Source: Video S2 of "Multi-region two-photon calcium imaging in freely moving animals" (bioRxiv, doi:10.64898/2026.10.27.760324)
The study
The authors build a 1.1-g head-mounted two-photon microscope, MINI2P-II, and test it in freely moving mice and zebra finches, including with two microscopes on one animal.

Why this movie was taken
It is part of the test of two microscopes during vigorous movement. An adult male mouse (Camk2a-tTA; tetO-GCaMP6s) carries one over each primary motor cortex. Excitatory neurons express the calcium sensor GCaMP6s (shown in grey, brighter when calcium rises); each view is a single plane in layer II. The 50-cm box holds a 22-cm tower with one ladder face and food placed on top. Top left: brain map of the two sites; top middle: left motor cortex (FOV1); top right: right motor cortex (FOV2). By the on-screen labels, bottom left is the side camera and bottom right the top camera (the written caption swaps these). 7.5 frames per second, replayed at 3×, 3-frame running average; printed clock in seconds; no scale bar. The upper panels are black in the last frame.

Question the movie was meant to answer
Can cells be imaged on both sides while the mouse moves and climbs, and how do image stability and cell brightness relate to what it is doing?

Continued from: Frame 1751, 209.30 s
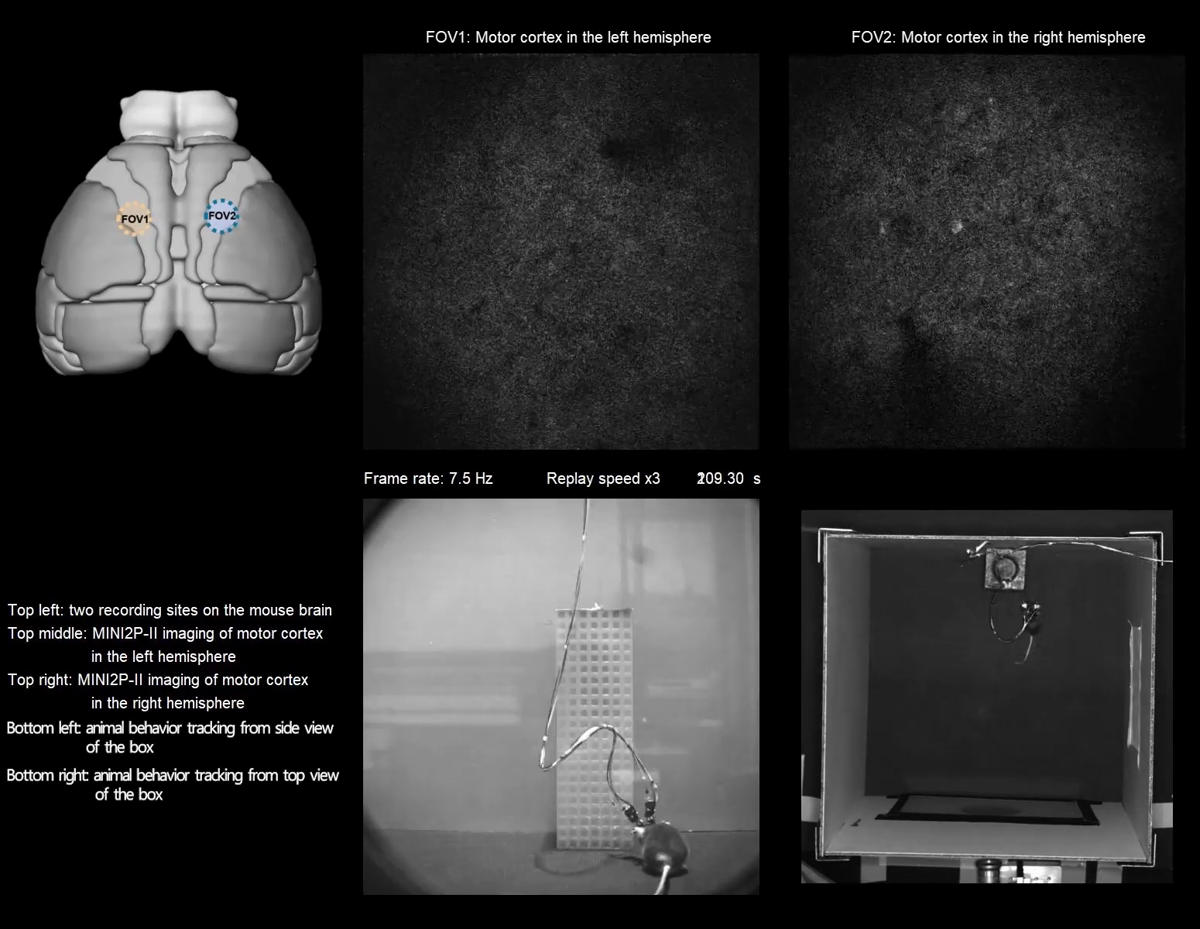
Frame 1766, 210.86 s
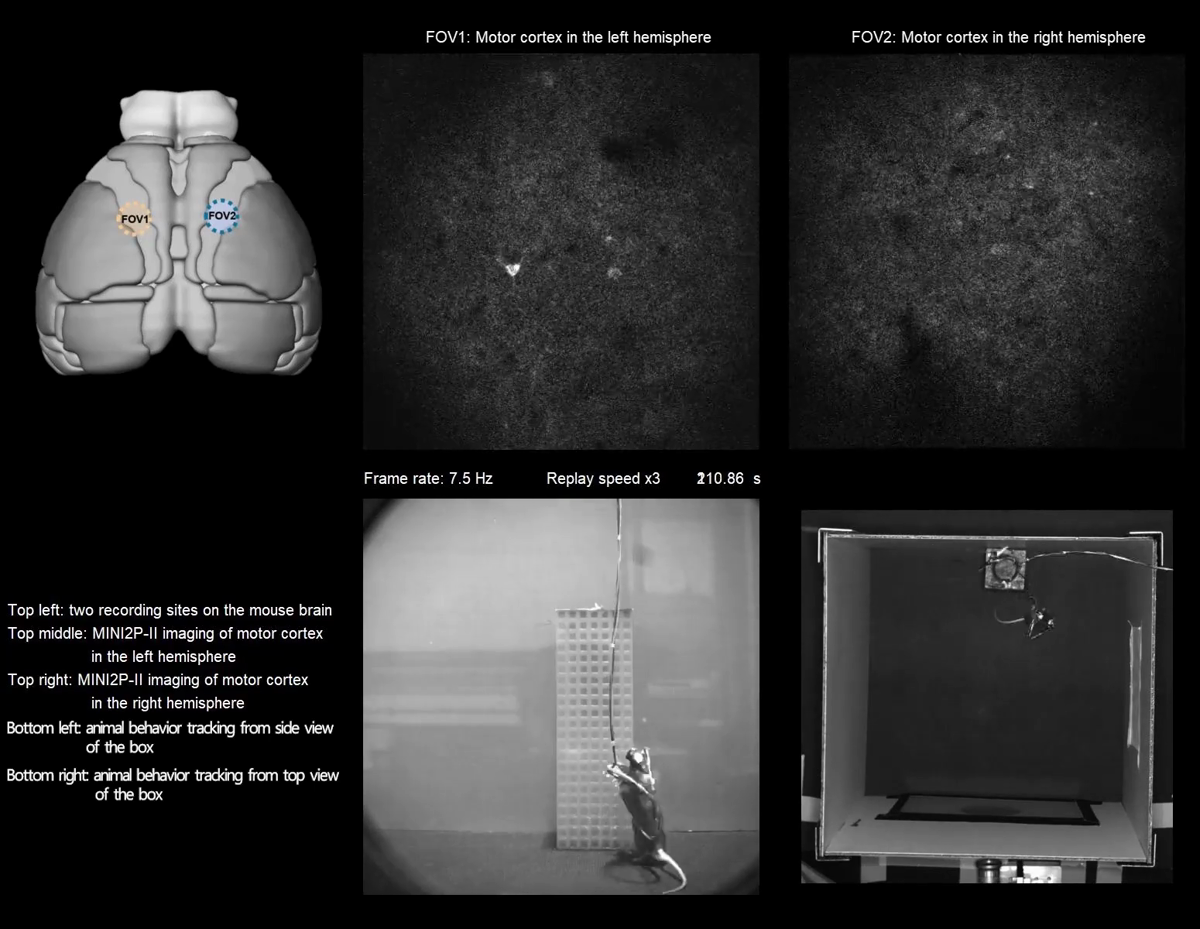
Activity swings back to left motor cortex as the mouse rears at the ladder again, while the right becomes sparser. A small medial left cell or process is bright by 209.82 s, with the mouse still low but its head lifting, then fades as the body extends. A more lateral left neuron appears at 210.34 s and is very bright by 210.86 s, with the mouse at full stretch, so it probably fired a sustained burst. A second medial soma emerges more weakly.

On the right, the central soma keeps fading, as expected once its burst ended, and an anterior soma brightens only briefly around 209.82 s. A few small puncta remain.

Left cells have now brightened during two rears. Extending the trunk and using the forelimbs could drive them, but two events cannot establish tuning. The hand is no longer visible, so its presence is unnecessary, though food expectation remains possible. Vessel shadows nearly hold position, and neighbouring cells change in opposite directions, favouring real activity over a focus shift.

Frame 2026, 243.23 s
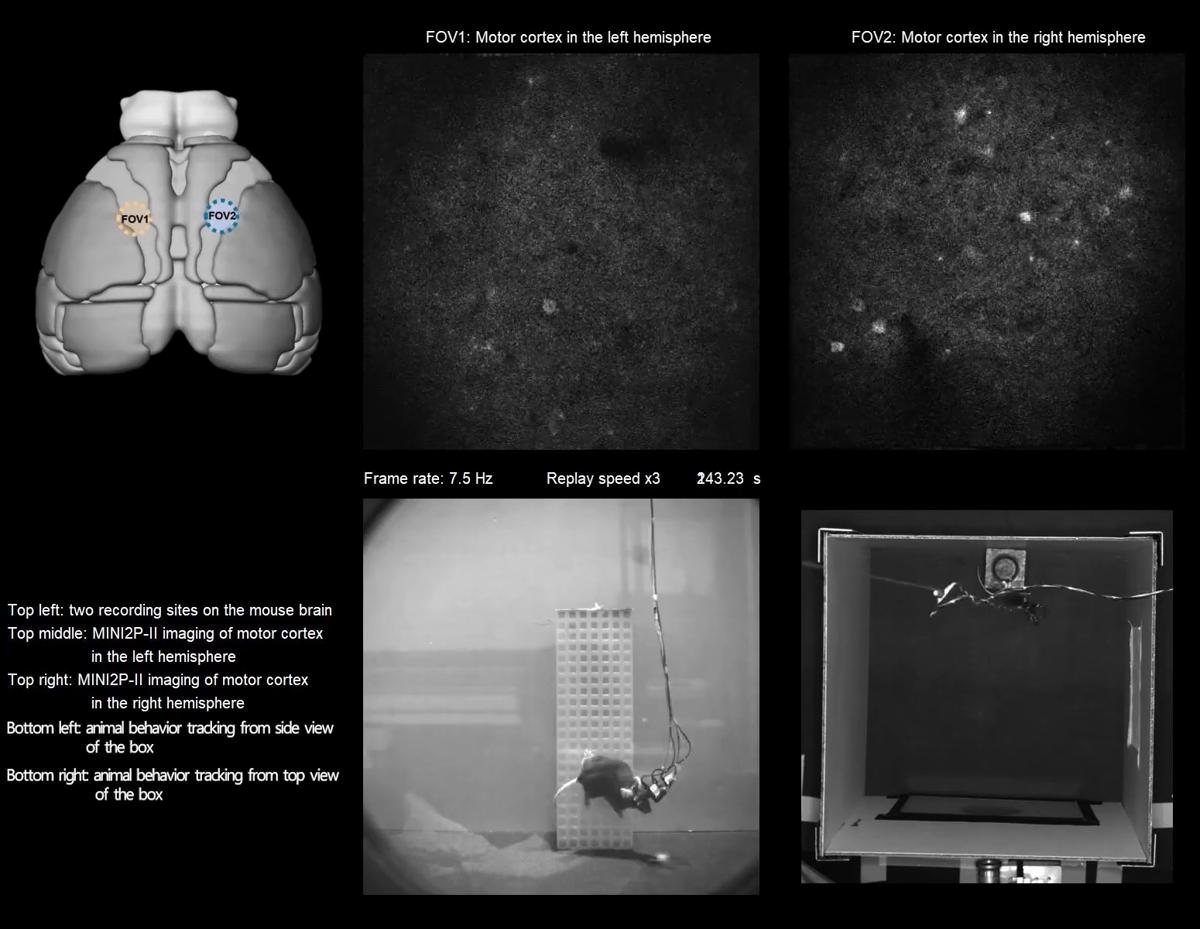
The mouse goes up the ladder a third time, and right motor cortex again recruits broadly, but in two waves that follow its movement on the ladder. On the floor, a rear at about 215 s raises scattered cells on both sides, especially on the right. During another rear beside the tower at 222 s, a small left group lights up, but not the cells that led at 210.86 s, so rearing does not recruit one fixed left ensemble. By 227 s the mouse is low again, with one posterior left neuron bright and the right sparse.

It mounts at about 229.5 s, and at 230-232 s several right neurons are very bright while the left rises more modestly, with two bright cells at 232 s. From about 233.5 to 236 s it stays at nearly the same height, tilted to one side, and both hemispheres fall back to a few cells. As it moves higher at about 237-240 s the right burst returns. Holding on to the ladder is therefore not enough; active limb movement or its sensory consequences is the more likely drive.

By 243.23 s the mouse is lower, turned sideways with its head dipping. A lateral right neuron bright at 238 s has faded. A central neuron bright at 232 s, the one active in both earlier climbs, leads again, joined by a posterior group. Uneven limb loading, arousal or sampling could explain the right bias.

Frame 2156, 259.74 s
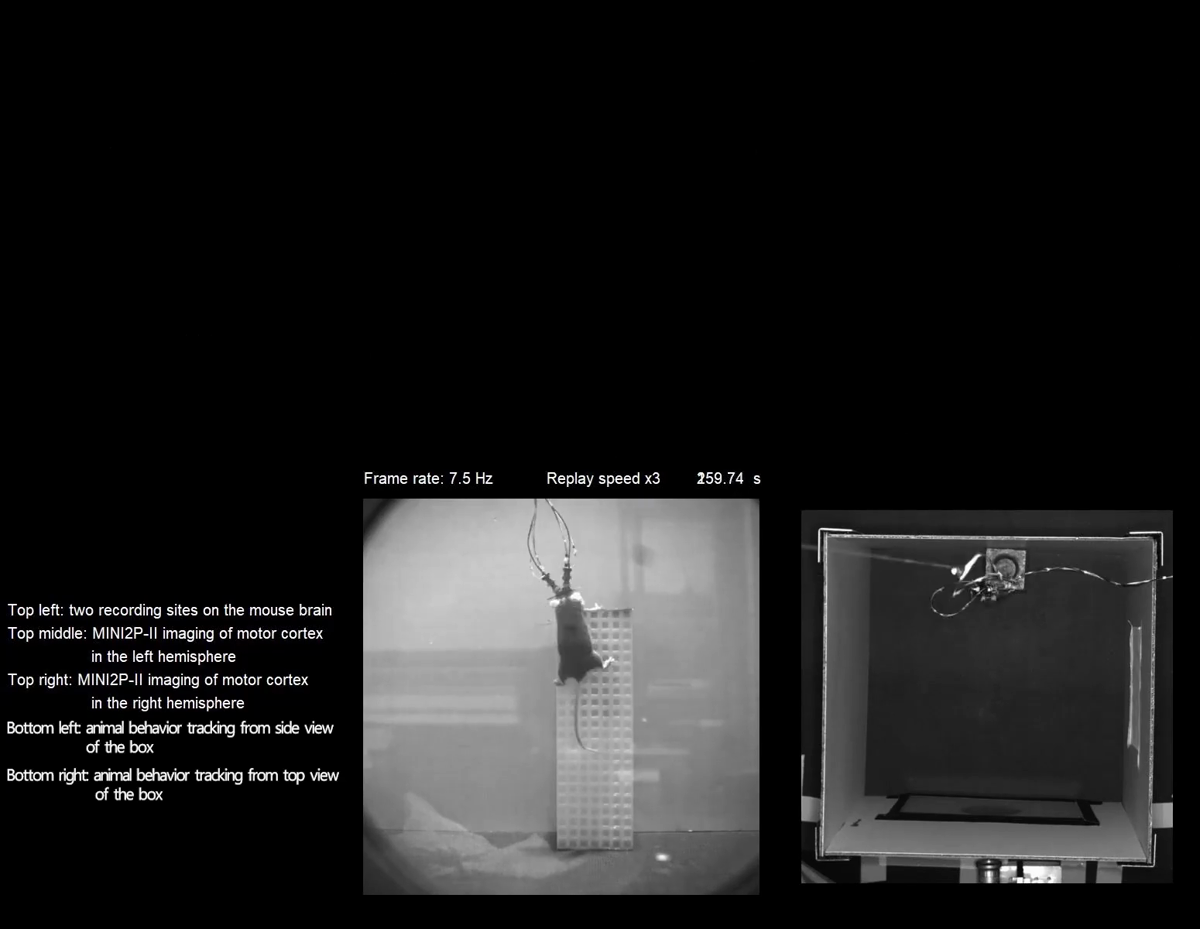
The motor cortices quieten after an abandoned climb, then both recruit neurons, the right more, as the mouse mounts the ladder again. The third ascent stopped short of the top: the mouse is back on the floor by 244-246 s, with one very bright right soma and a small left group at 246.22 s. Both sides are weak at 248.69 s as it stands upright beside the tower, so an upright posture alone does not drive them strongly. One left neuron is very bright at 251.29 s, at the ladder foot, while almost everything else is silent.

From about 253 s the mouse goes up the ladder and both populations rise together, the left from very few cells to its ordinary level and the right to about twice as many. The right leads at 254.28 s as well as at 256.75 s, and both sides remain active at 259.22 s, the last view of the neurons checked here. Ladder effort is therefore two-sided, with a right-sided excess in these views. Limb movement and load, arousal or food expectation could each drive it.

At 259.74 s the mouse reaches the top edge, but the blank panels reveal nothing about its neurons. Across the ascents, a part of the right ensemble recurs while other cells change, so activity follows behaviour through partly repeatable sets rather than at random.

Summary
Layer II excitatory neurons of both primary motor cortices combine sensory, motor and callosal input and help drive the output cells that influence mainly the opposite limbs. GCaMP6s reports their spike bursts with about a second of blur. Few cells were active at 0.26 s, but rears at the tower foot raised both sides within seconds. Right cortex then fired broadly in every ascent (about 13-22, 128-137, 230-232 with 237-240, and 253-259 s), with about twice as many cells up as in the left, which stayed near its usual level or rose modestly. When the mouse paused on the ladder (about 233.5-236 s) both sides fell back. On the tower top small sets took turns, and some neurons returned at each spell of crouching or leaning. Right bursts also came during edge searching just before both descents (106.6-110 and 192-197 s). On the floor, ensembles changed within about half a second while turning (119-121.55 s) and rearing (206-211 s). The pattern is sparse, with partly repeatable sets for climbing, crouching and leaning. Limb, postural, sensory or arousal signals could each drive it.

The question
The movie answers this in part. Cells on both sides can clearly be imaged while the mouse walks, turns, rears and climbs. The displayed image shifts by less than half a pixel throughout, so single neurons can be followed for over four minutes. That does not measure raw brain motion: other recordings of the study are about as steady, so the frames may have been aligned first. The fine dark texture stays largely unchanged, except for short dips such as the right view near 110.7 s, so large focus shifts are unlikely but slight ones remain possible. Brightness does follow behaviour: right cells bright in one ascent tend to be bright in the others (overlap about 0.35, against 0.20 for randomly placed windows), whereas crouching uses mostly other cells. A few repeats in one mouse do not establish tuning. The blank panels at 259.74 s show nothing about the neurons.

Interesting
1. Some neurons followed posture. An anterior right and a left neuron were bright for 35-45% of the crouching time on the tower and only 2-3% of the rest. A lateral left and a medial right neuron returned during leans over the edges (about 81-110 and 184-192 s). One central right neuron was bright in every ascent and around both descents, but was dark during crouching and on the floor. I am fairly sure of the recurrence, not of the cause: limb load, neck posture, balance or eating. Paw, jaw and head-angle tracking with registered cell traces would test it.

2. Right cortex exceeded left in every ascent, but fell back when the mouse stopped moving on the ladder. This suggests active limb movement or its sensory return rather than gripping as such. I am moderately sure of the bias in these views, but it may reflect which cells were sampled. Limb muscle recordings, more mice and swapped imaging sites would test it.

3. Both right-sided bursts began some three to four seconds before the body tipped over the ladder edge, while the head was dipping over several edges. In reaching mice motor cortex neurons shift only about half a second before movement (PMC13089743), so the edge movements themselves seem likelier than preparation. My confidence is low. Comparing edge searches that do and do not lead to descent would test it.

